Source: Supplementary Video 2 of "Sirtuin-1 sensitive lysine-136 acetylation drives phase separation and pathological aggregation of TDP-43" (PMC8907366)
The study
TDP-43 is an RNA-binding protein found in aggregates in patients with ALS and frontotemporal lobar degeneration. The authors ask how acetylation of particular lysines affects the protein, using site-directed mutants and direct incorporation of acetyl-lysine in cultured human cells.

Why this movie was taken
It is part of the long-term live imaging of one mutant, K136Q, in which lysine 136 in the first RNA recognition motif is replaced by glutamine to mimic acetylation. HEK293E cells were transfected with K136Q TDP-43 carrying EGFP at its C-terminus, and filmed 48 h after transfection at 37°C and 5% CO2. Green is the EGFP-tagged mutant protein; the faint grey cell outlines look like transmitted light, though the paper does not say so. Single panel. The stated interval is 5 min for 4 h, but the file has only 27 frames, fewer than that schedule would give, so the duration shown is uncertain. No clock or scale bar is visible in the frames checked.

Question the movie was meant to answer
How is the mutant protein distributed inside living cells, and does that distribution change over time?

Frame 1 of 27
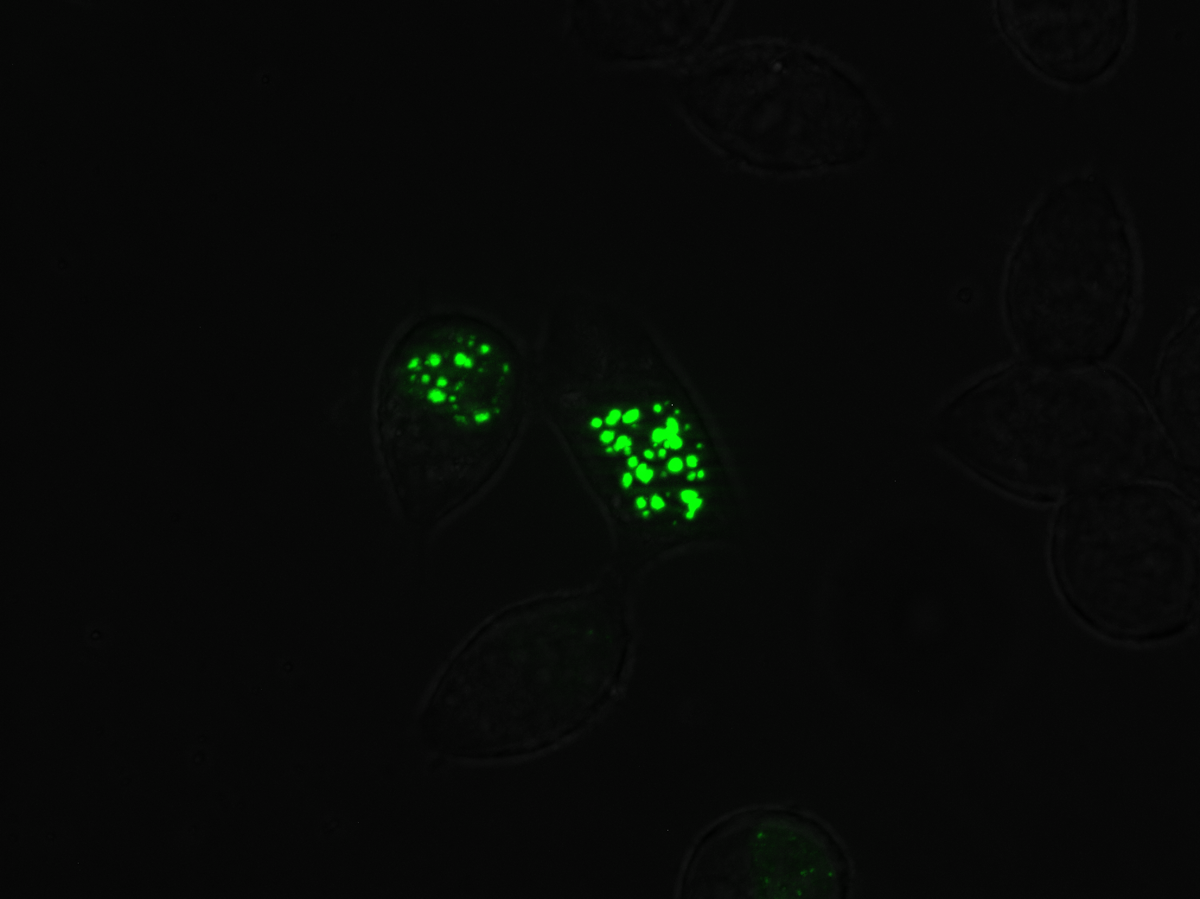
TDP-43 normally shuttles but sits mostly in the nucleus, where its two RNA recognition motifs bind GU-rich RNA and help control splicing. Its low-complexity C-terminal tail drives self-association, and bound RNA tends to keep the protein soluble. Glutamine at lysine 136 removes a positive charge within the first motif. In other work this mimic, like its K145Q relative, binds target RNA less well and forms nuclear foci (PMC10567115), so the protein should be freer to condense. The movie tests where it goes in living HEK293E cells and whether its assemblies persist, move or merge.

By 48 h after transfection, the mutant has already demixed. In the brightest cell, TDP-43 is packed into about 30 foci, though the display is too saturated to judge the dilute pool. Many foci are round, as liquid-like droplets would be, while others are lobed, which could mean droplets caught fusing or solid particles stuck together. A neighbour holds fewer, smaller foci. Two dim cells show the normal starting state: mostly diffuse protein with tiny puncta, filling one rounded, sharply bounded region with dark cytoplasm beside it, as expected of the nucleus. The foci of the bright cells occupy a similar compact region, so they are very probably nuclear too, although no nuclear marker is present. The contrast between dim and bright cells fits condensation that scales with expression. Most other cells appear untransfected.

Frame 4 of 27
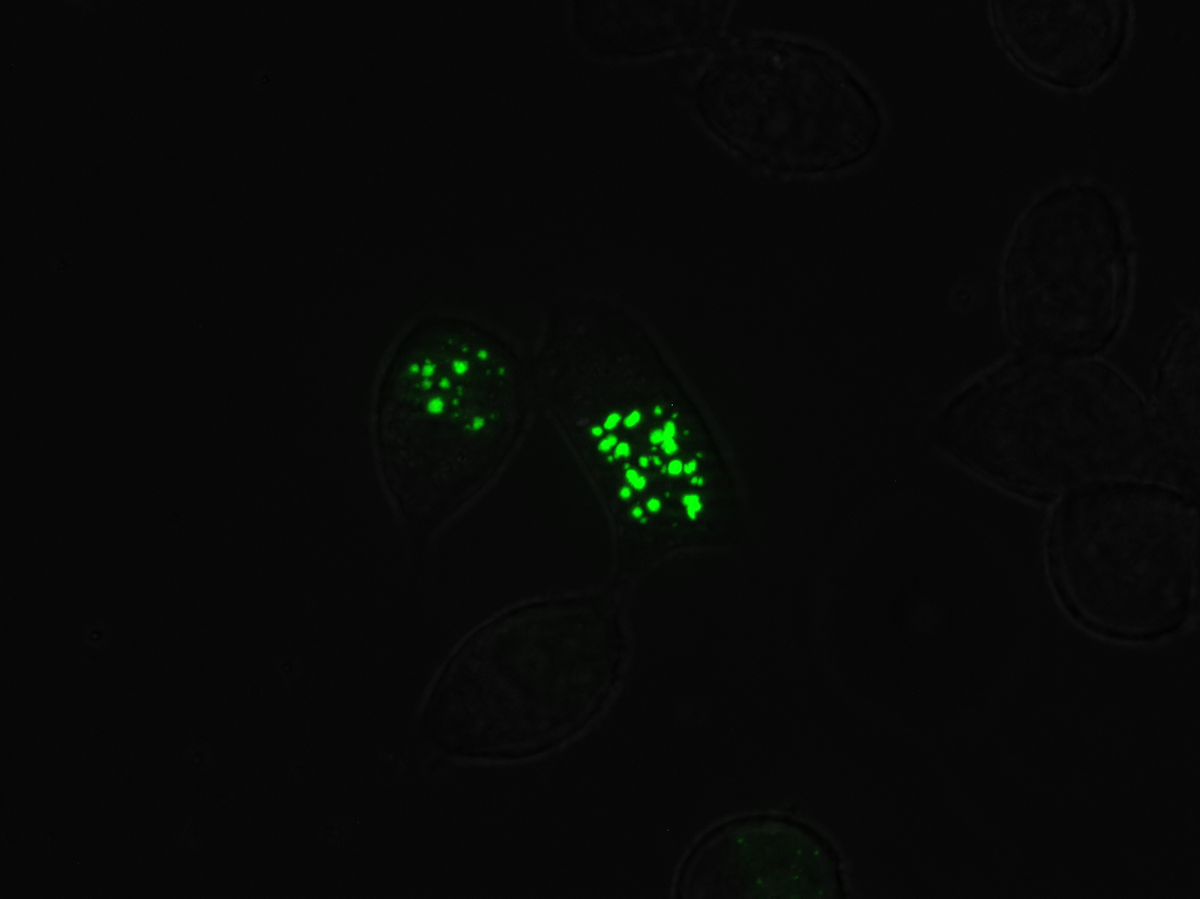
The mutant's condensates persist and only jostle locally, as expected of bodies caged by surrounding chromatin in a nucleus. In the brightest cell, most large foci can be followed throughout, keeping their neighbours while shifting by about their own width or less.

Contacts there form and open without clear coalescence. Toward the cell's lower left side, one focus moves against a larger one and the pair remains a doublet. Meanwhile a single-looking focus at the left edge stretches into a two-lobed body, and one at the right edge resolves into two. The big lobed clusters also keep their lobes. Freely flowing droplets this small would usually round up within seconds to minutes, so if frames are really 5 min apart, this weakens the idea of droplets caught mid-fusion and favours a viscous or gel-like material, although foci overlapping in depth could also look like doublets.

The neighbour offers one counterexample: its upper-right pair of touching foci becomes a single, nearly round body within two frames, as fusing droplets would, though one focus sliding over the other in depth is possible.

The neighbour and a dim cell each lose about a quarter of their signal together, so bleaching is the likely cause rather than dissolution. No release into the cytoplasm is visible.

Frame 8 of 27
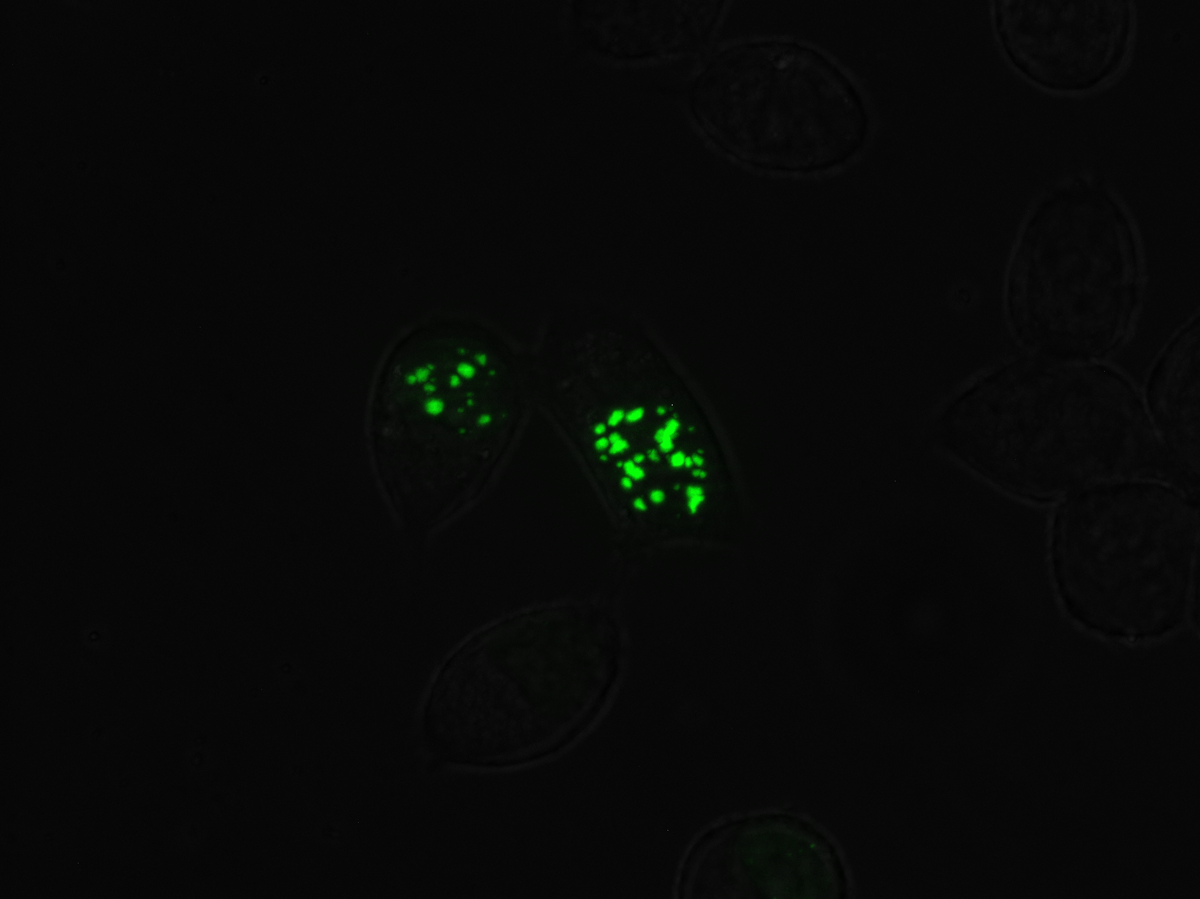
The mutant's condensates are mostly exchanging neighbours, with one possible fusion. In the brightest cell, a two-lobed focus near the upper left comes apart: one lobe stays round while the other moves against an adjacent focus, forming a new lobed body. On the opposite side, another joined pair separates into two foci. So at least some doublets are only loosely touching or overlapping in depth, rather than being bonded or stalled in fusion.

Other contacts tighten. A small satellite near the lower end joins its larger partner as one wedge-shaped body, about one and a half times as long as wide, which could be a merger that has not yet relaxed. The three-part cluster at the upper right closes into a continuous but elongated mass. Neither rounds up, which still fits slow, gel-like material, though saturation could hide gaps between foci.

Both arrays also swing as groups: the brightest cell's foci turn by about 7° one way and back, while the neighbour's swing roughly 16° and return most of the way. Their containing bodies, probably the nuclei, are therefore rocking or tilting and carrying the foci along. Below, the brightest cell's broad contact with a weakly expressing cell thins to a narrow bridge. Both bright cells keep their condensates confined, with no visible cytoplasmic assemblies.

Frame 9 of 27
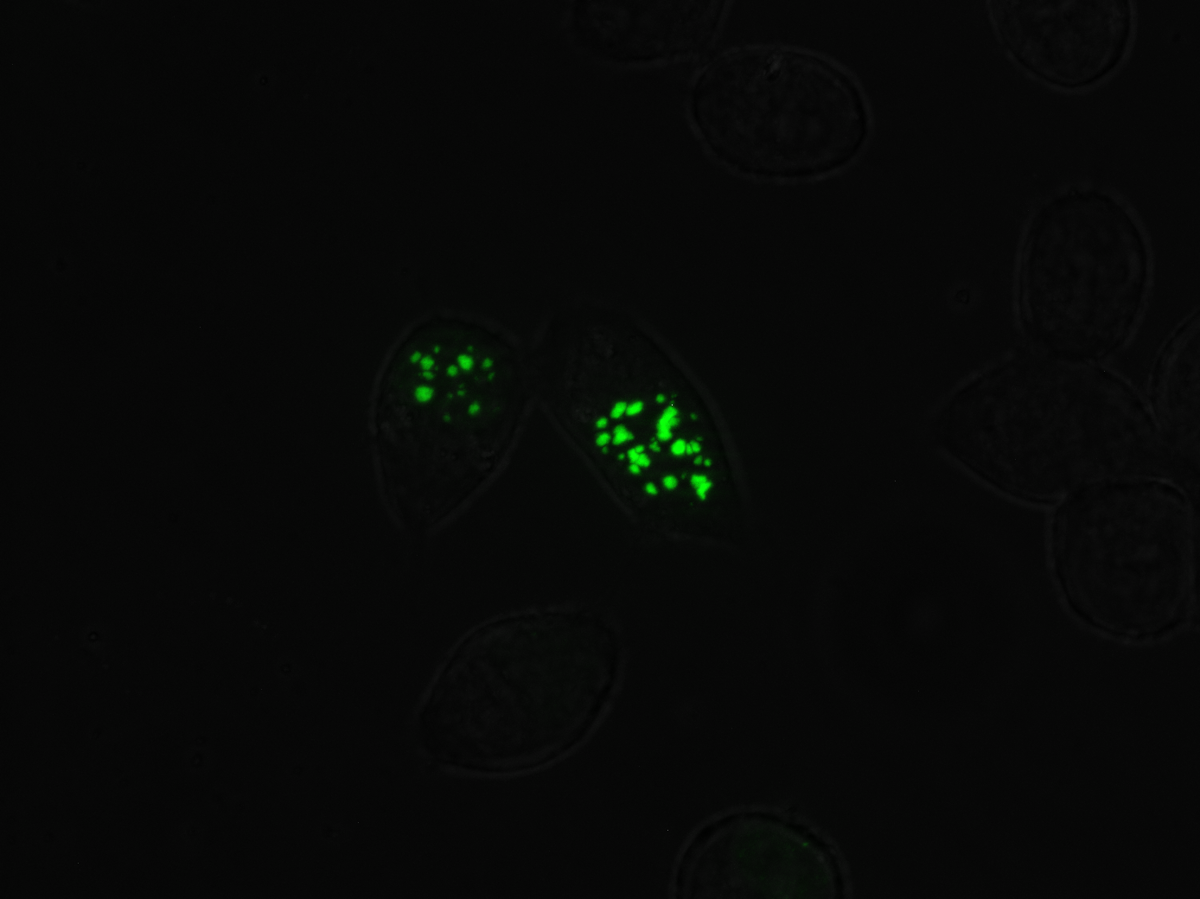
The brightest cell is losing its hold on the cell below, and the mutant TDP-43 foci move with the change in tension. The bridge between the two cells is now only a thin thread; the lower cell draws back while the brightest cell's flank pulls inward to a steeper slant. Its foci shift together toward the cell's upper end, with the lower ones also swinging sideways, a turn of about 7°. Recoil of the cell body after losing an attachment could account for this.

The neighbour's foci turn the opposite way by about 9°, its left-hand ones rising as its right-hand ones drop slightly, while its outline hardly changes. Opposite senses cannot come from stage drift, so the foci seem embedded in a body that can turn inside the cell. This strengthens the nuclear reading; in other cultured cells, motors and the cytoskeleton can turn nuclei, though the cause is not visible here.

Local contacts still change. In the brightest cell, foci on both sides of the lower-left doublet draw in to make a clover-like cluster with distinct lobes. The lowest focus, formed when a satellite joined its partner, stays a single wedge, so that contact has not reopened.

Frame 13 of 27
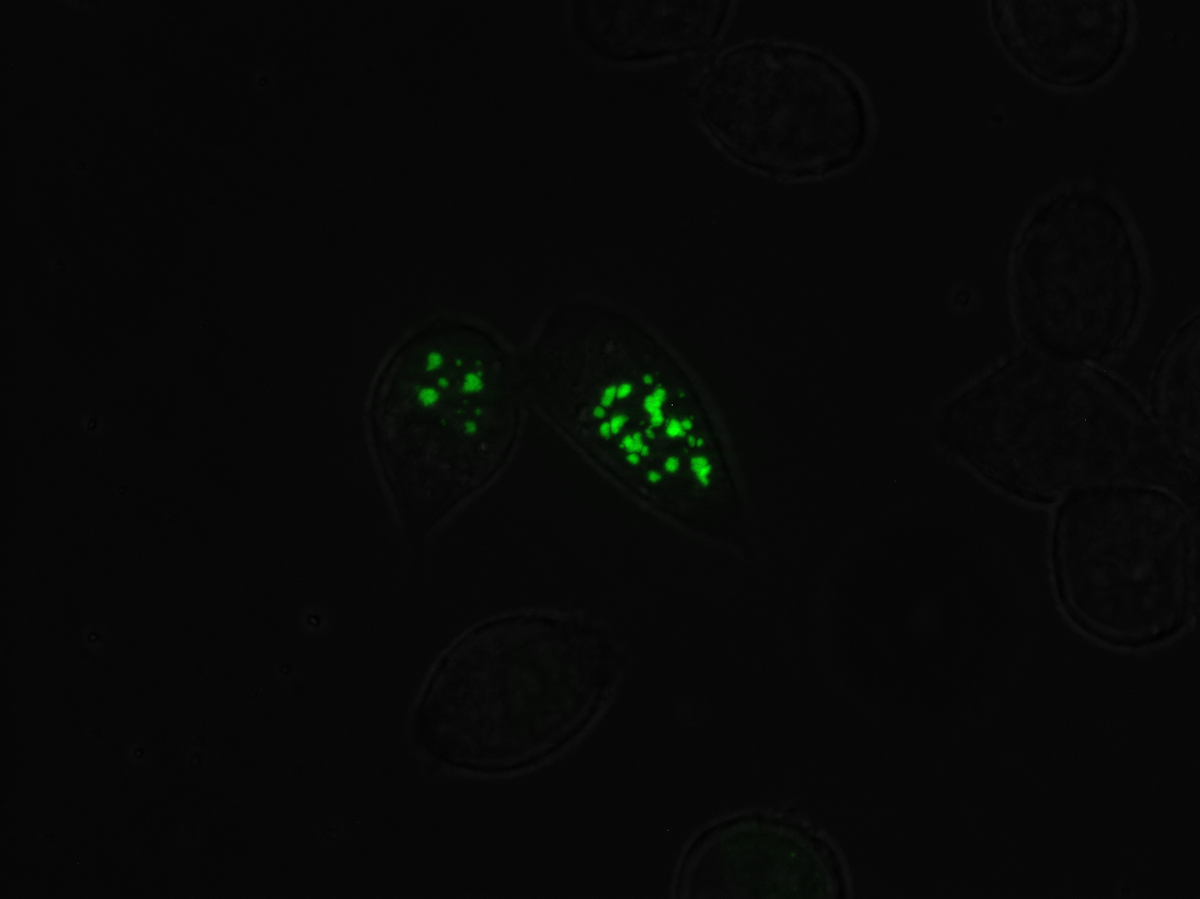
The neighbouring cell seems to consolidate its mutant TDP-43 into fewer, larger bodies as its array turns about 18° further. Its upper-left pair draws together and becomes one compact focus, while several foci on its right gather stepwise into a single lumpy mass. Condensates that still exchange protein could merge this way over several frames. However, the array also narrows, from about 80 to 68 pixels across, as its right side drops, so a compartment tilting in depth could make separate foci overlap.

The brightest cell has lost its thread to the cell below and now ends in a single taper. Its foci drift and turn together by about 6°, opposite to the neighbour's sense, and most keep their identity. The elongated upper-right mass shows lobes again, so its earlier apparent closure was not full fusion, and one lobe of the clover partly separates. The lowest focus does the reverse: the wedge left by the satellite's joining stays whole and becomes nearly round. That is what slow coalescence of a viscous droplet would look like, and it took several frames. Crowding alone does not force merger, so material state, chromatin barriers or depth may explain why contacts differ.

A faint diffuse pool in a bounded region around the neighbour's foci fits condensates coexisting with soluble protein in the probable nucleus.

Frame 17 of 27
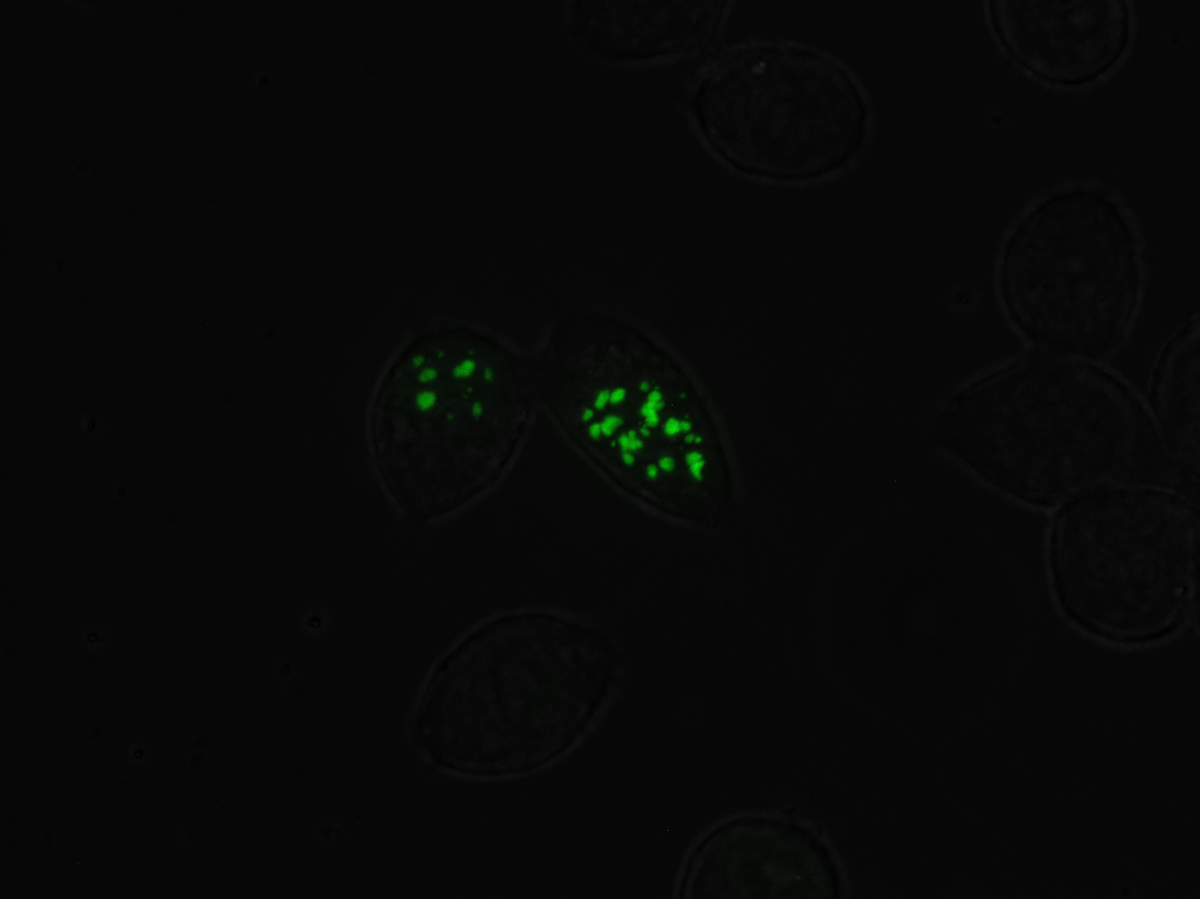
The neighbour's array swings back, and its seemingly merged TDP-43 bodies reopen. Its foci turn by about 24° in the sense opposite to the last interval, more than half of it in the first frame, and the array widens again. At the same time the compact upper-left focus gives way to two or three separate foci, and a small focus stands clear of the right-hand mass. That weakens my last note: much of the apparent consolidation was probably foci overlapping in depth as the compartment tilted. The reversal also means the body holding them, probably the nucleus, rocks rather than spins steadily. The large lower-left focus keeps nearly the same shape, with no lasting relaxation.

In the brightest cell the foci turn only slightly further in their earlier sense, and nearly every focus keeps its partners. The upper-left pair lies close without joining, a lobed pair beneath it opens slightly, and the clover's loosened lobe draws back in. Such reversible contacts suggest bodies that touch but resist coalescence, the lowest focus being the exception because it stays single.

The neighbour pulls in its tapered lower end and becomes blunter, perhaps through weakened adhesion or cortical contraction; the brightest cell's taper changes little. The foci do not spread into the space around them, so the probable nuclear confinement holds.

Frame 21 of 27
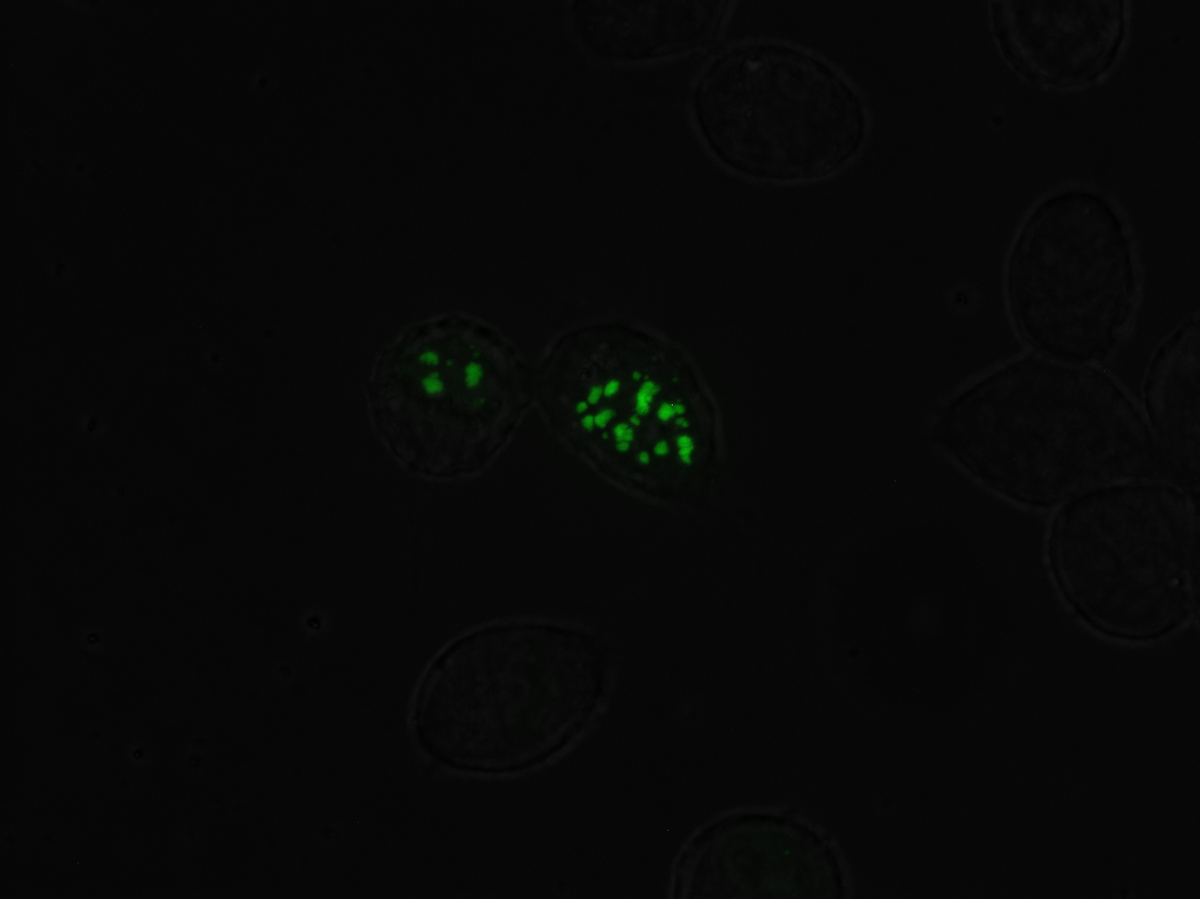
The neighbouring cell lets go of its tapered end and rounds up, while its mutant TDP-43 gathers again into fewer visible bodies. The taper thins and is gone within about two frames, leaving a smaller, rounder cell with a rougher edge. Lost adhesion with cortical tension would do this, and stress or mitotic entry are possible causes; neither chromosomes nor envelope breakdown can be seen.

Inside it, the upper-left foci become one body, and a small focus between them and the lower-left one seems to join the latter, leaving three main bodies. The lower-right focus fades, probably by leaving the focal plane, so rounding and tilt could again mimic fusion.

The brightest cell also shortens, briefly trailing a thin process like a retraction fibre. Its foci shift together with their order kept; the clover tightens but stays lobed. Cell contraction therefore moves the condensates without making them flow together or spread through the cytoplasm, as expected of stiff bodies held in a probable nucleus.

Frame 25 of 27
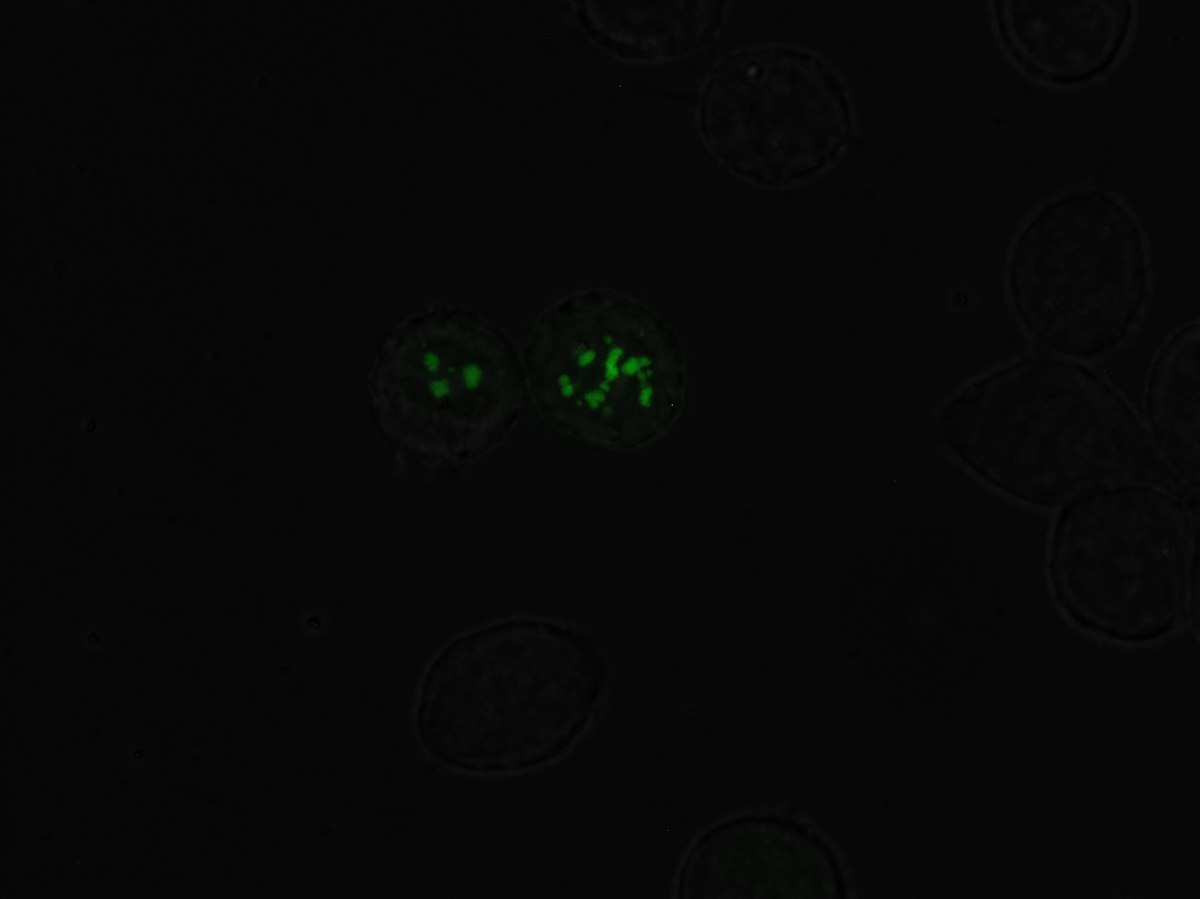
The brightest cell now completes the rounding its neighbour began, losing its tapered end within about two frames, leaving thin fibres behind and becoming nearly spherical. Lost adhesion with cortical tension still fits. An untransfected cell above does the same, with its own fibres and a rougher edge, while others stay elongated. The mutant therefore need not be the cause; shared stress or separate mitotic entries are possible.

As the cell rounds, its mutant TDP-43 foci move with it and fewer remain visible. The isolated lower foci fade in place, as does one in the left group. The outer member of the upper-left pair fades the same way, to a faint shadow beside its partner, so that pair has not merged: the elongated body left is simply the inner focus. The cell loses about 42% of its signal in this interval, against 17% in a dim cell, so bleaching alone is not enough. The foci probably left the focal plane as the cell grew taller; dissolution is less likely but not excluded. The clover and central mass stay irregular.

In the neighbour, a small focus again stands out between the two left bodies and then touches the upper one, weakening the joining I suggested earlier. The faint haze around the brightest cell's foci continues smoothly past the cell edge, so it is out-of-focus light rather than TDP-43 released into the cytoplasm.

